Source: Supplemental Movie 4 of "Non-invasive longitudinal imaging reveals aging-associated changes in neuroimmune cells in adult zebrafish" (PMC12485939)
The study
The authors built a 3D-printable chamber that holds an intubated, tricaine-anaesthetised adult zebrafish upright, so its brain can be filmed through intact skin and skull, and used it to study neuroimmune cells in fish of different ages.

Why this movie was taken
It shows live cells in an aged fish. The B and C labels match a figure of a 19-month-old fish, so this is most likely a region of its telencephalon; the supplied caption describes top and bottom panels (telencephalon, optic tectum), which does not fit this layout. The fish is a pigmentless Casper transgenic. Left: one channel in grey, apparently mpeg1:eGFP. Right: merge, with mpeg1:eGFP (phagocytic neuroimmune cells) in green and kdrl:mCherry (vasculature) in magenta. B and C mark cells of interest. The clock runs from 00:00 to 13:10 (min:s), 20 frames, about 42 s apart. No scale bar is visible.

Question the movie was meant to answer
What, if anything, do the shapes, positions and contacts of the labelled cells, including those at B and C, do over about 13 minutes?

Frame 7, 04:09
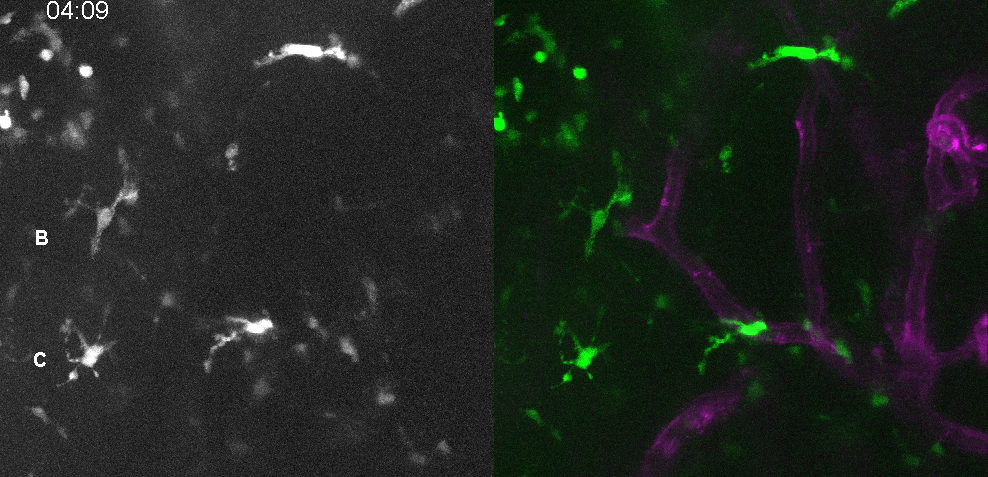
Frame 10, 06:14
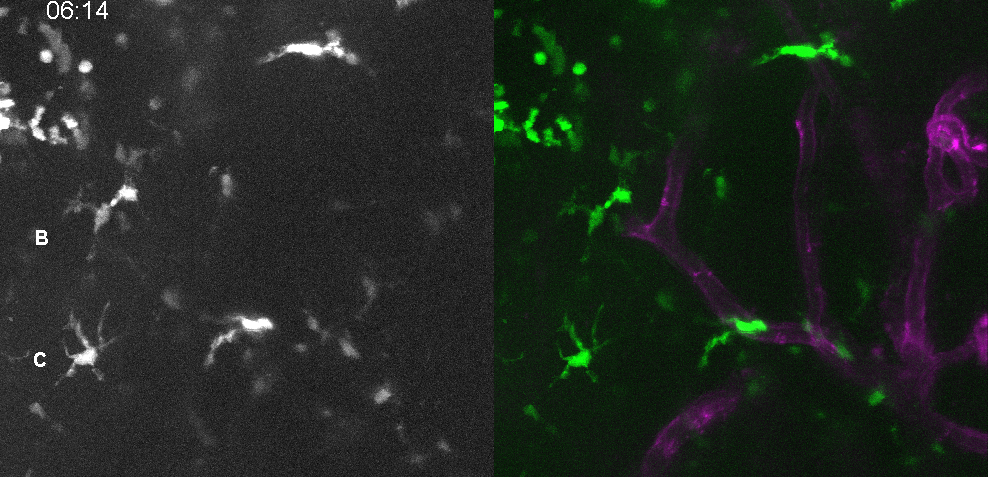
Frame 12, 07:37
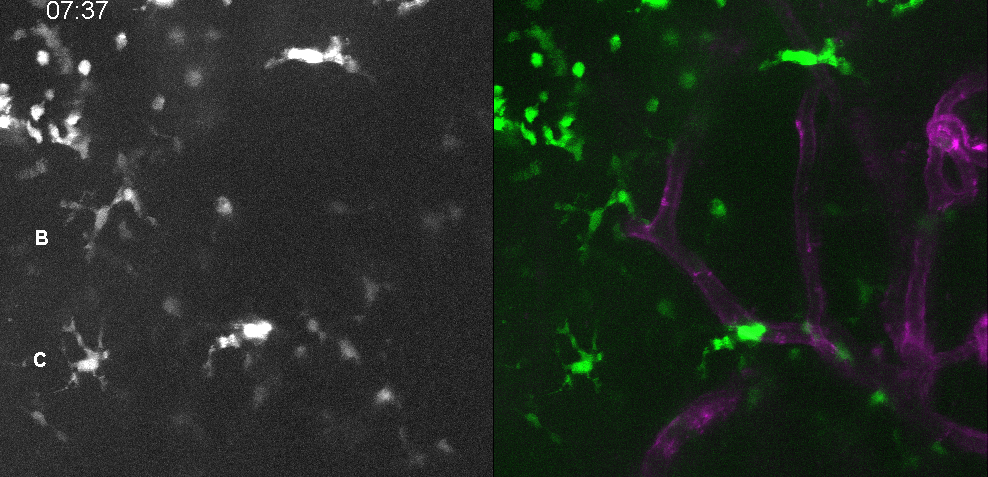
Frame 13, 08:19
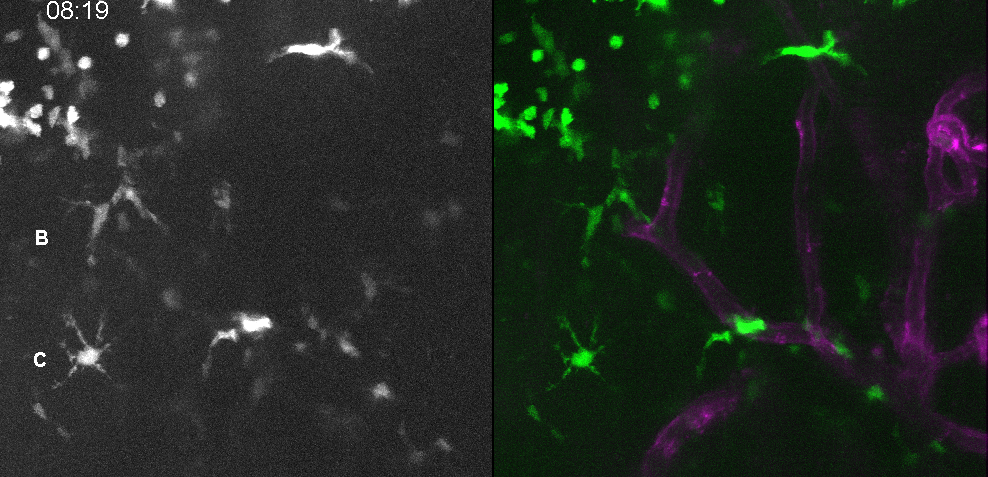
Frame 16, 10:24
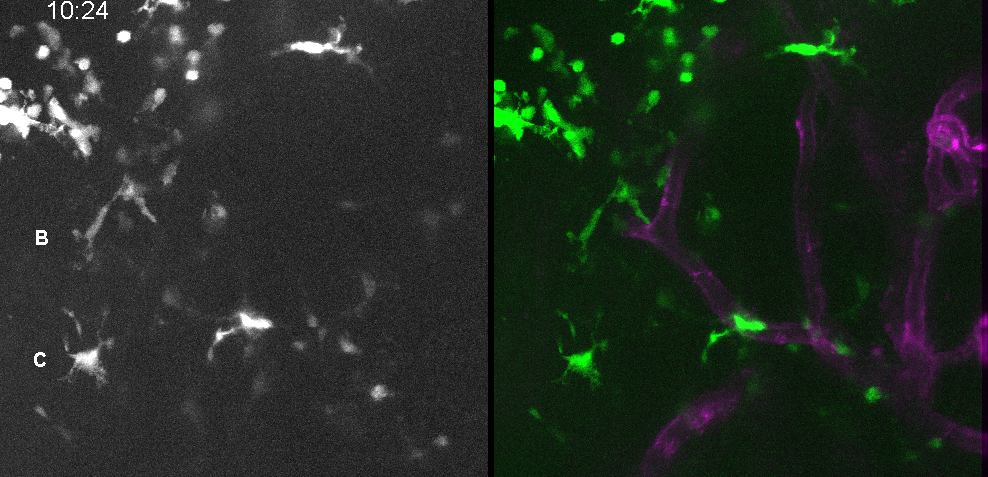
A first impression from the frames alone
Rounded phagocytes build up into a dense mass within minutes while the branched cells nearby stay put. Seen: scattered round bodies give way to bent, elongated cells around 06:14, then to a near-continuous saturated mass from about 09:00 that lasts to the end. Faint bodies beside B and between C and the perivascular cell keep roughly the same brightness, so a uniform focus change does not easily explain the gain. Established: in other tissues leukocytes can accumulate in minutes around damage. Inference: local recruitment or aggregation, possibly provoked by the imaging laser or by hidden injury, with tissue tilting into the plane as the main rival. Some cells brighten without moving sideways, which favours tilt for part of the change.

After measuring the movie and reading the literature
Immune-cell "pile-up" is probably tissue drifting into focus
In a film of one aged zebrafish's brain, immune cells seem to crowd into one corner within minutes; around that crowd a few cells simply brighten where they already are while many cells elsewhere dim, so a slow shift in depth is the likeliest cause, although cells inside the crowd could not be followed well enough to prove it.

The first reader saw green phagocytes build into a dense mass at the upper-left edge of one aged fish's telencephalon and suggested recruitment, with tissue tilt as the main rival.

What could not be shown comes first. The raw depth stacks are not available, and inside the mass only 1 of 12 bodies could be traced back to a fade-in; 6 were lost while still bright and 5 almost at once, in a crowded, saturated area. Faint precursors were no commoner than chance at new sites against the same corner (1 of 24). The mass and its neighbours rise over the same minutes, but frame-to-frame only 3 of 7 gaining signals follow it, and the perivascular cell's opposite trend disappears.

The build-up itself is there: the bright area roughly triples and detected bodies go from about 15 to nearly 40. The claim of steady neighbours is wrong. Of 34 sites elsewhere, 20 dim by more than 15%, 8 hold and 6 brighten; bleaching may contribute. The vessels cannot serve as a reference, because the magenta channel is one still picture in all 20 frames.

The surroundings favour a shift in depth. In the same corner outside the mass, 4 of 14 bodies brighten in one place, against 0 of 30 in the rest of the field with the same tracker. Of three cells inspected by hand, all rise from near background and two sharpen from blur. One migrating cell, tracked over 78 pixels, shows that sideways travel would be visible, and no clear front enters from the edge. The movie was shifted sideways by up to 10 pixels to correct motion. The source figure shows a dense green band touching the filmed box, and a rendering shows a curved, cell-rich layer over the brain.

The authors list drift as a limitation but do not discuss the mass. A review warns that small axial displacements create false dynamics. After injury to adult zebrafish meninges, neutrophils gather over hours. The one other time-lapse file, from a young fish, shows no such mass; no second aged-fish film exists here.

Verdict: a real change in the images, probably (about 70%) tissue entering the imaged depth. Seen: in-place brightening of 4 of 14 neighbours and dimming of 20 of 34 sites. Untested: the depth shift itself, the layer involved, and whether some cells in the mass truly crawl. The same shift might also affect the paper's cells B and C; that is inference.

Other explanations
1. Genuine recruitment or aggregation as main cause: about 15%. For: shape changes; 6 of 12 mass bodies are lost while bright rather than faded; few precursors. Against: no inward front, fade-in confined to the corner (4 of 14 vs 0 of 30), second patch at another edge, 20 of 34 sites dim. Vertical arrival cannot be excluded. No laser-power control exists.
2. Roughly equal mixture of drift and real crawling in the overlying layer: about 12%.
3. Display scaling, lateral drift alone or rising reporter: about 3% together. A background-subtracted 180-level rise in single cells with dimming elsewhere excludes scaling; registration crops rather than adds tissue.
Bleaching may explain part or all of the dimming (20 of 34), which would remove that support for drift; it cannot produce the gain. A tracking positive control exists: one migrating cell moved about 78 px; only one such cell was counted.

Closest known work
Nearest: PMC7187339 (opened, passages): multiphoton motion-artefact review; small axial displacements give false dynamics. Same mechanism; differs in organism and in this event. PMC12485939 (opened, source): same movie, drift named as a limitation, this event not reported. PMC13107746 (opened, passages): adult zebrafish meninges after deliberate vessel injury; lyz+ neutrophils accumulate within a few hours and densely by 10 h; differs in injury, marker and speed. PMC4073275 and PMC7237208: search openings only. Left as new: only the identification of this particular artefact in this movie, and that its vessel channel is a still.

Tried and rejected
Vessels as focus reference: impossible, frozen image. Precursor test: did not support drift (1 of 24 above the local null). Whole-trace correlation as proof of synchrony: withdrawn as trend-driven; differenced values are mixed. Tracking within the mass: 5 of 12 lost early through crowding and saturation. Global scaling: rejected. My first draft's claim that the mass mostly brightens in place is withdrawn; it holds for 4 of 14 bodies outside the mass.

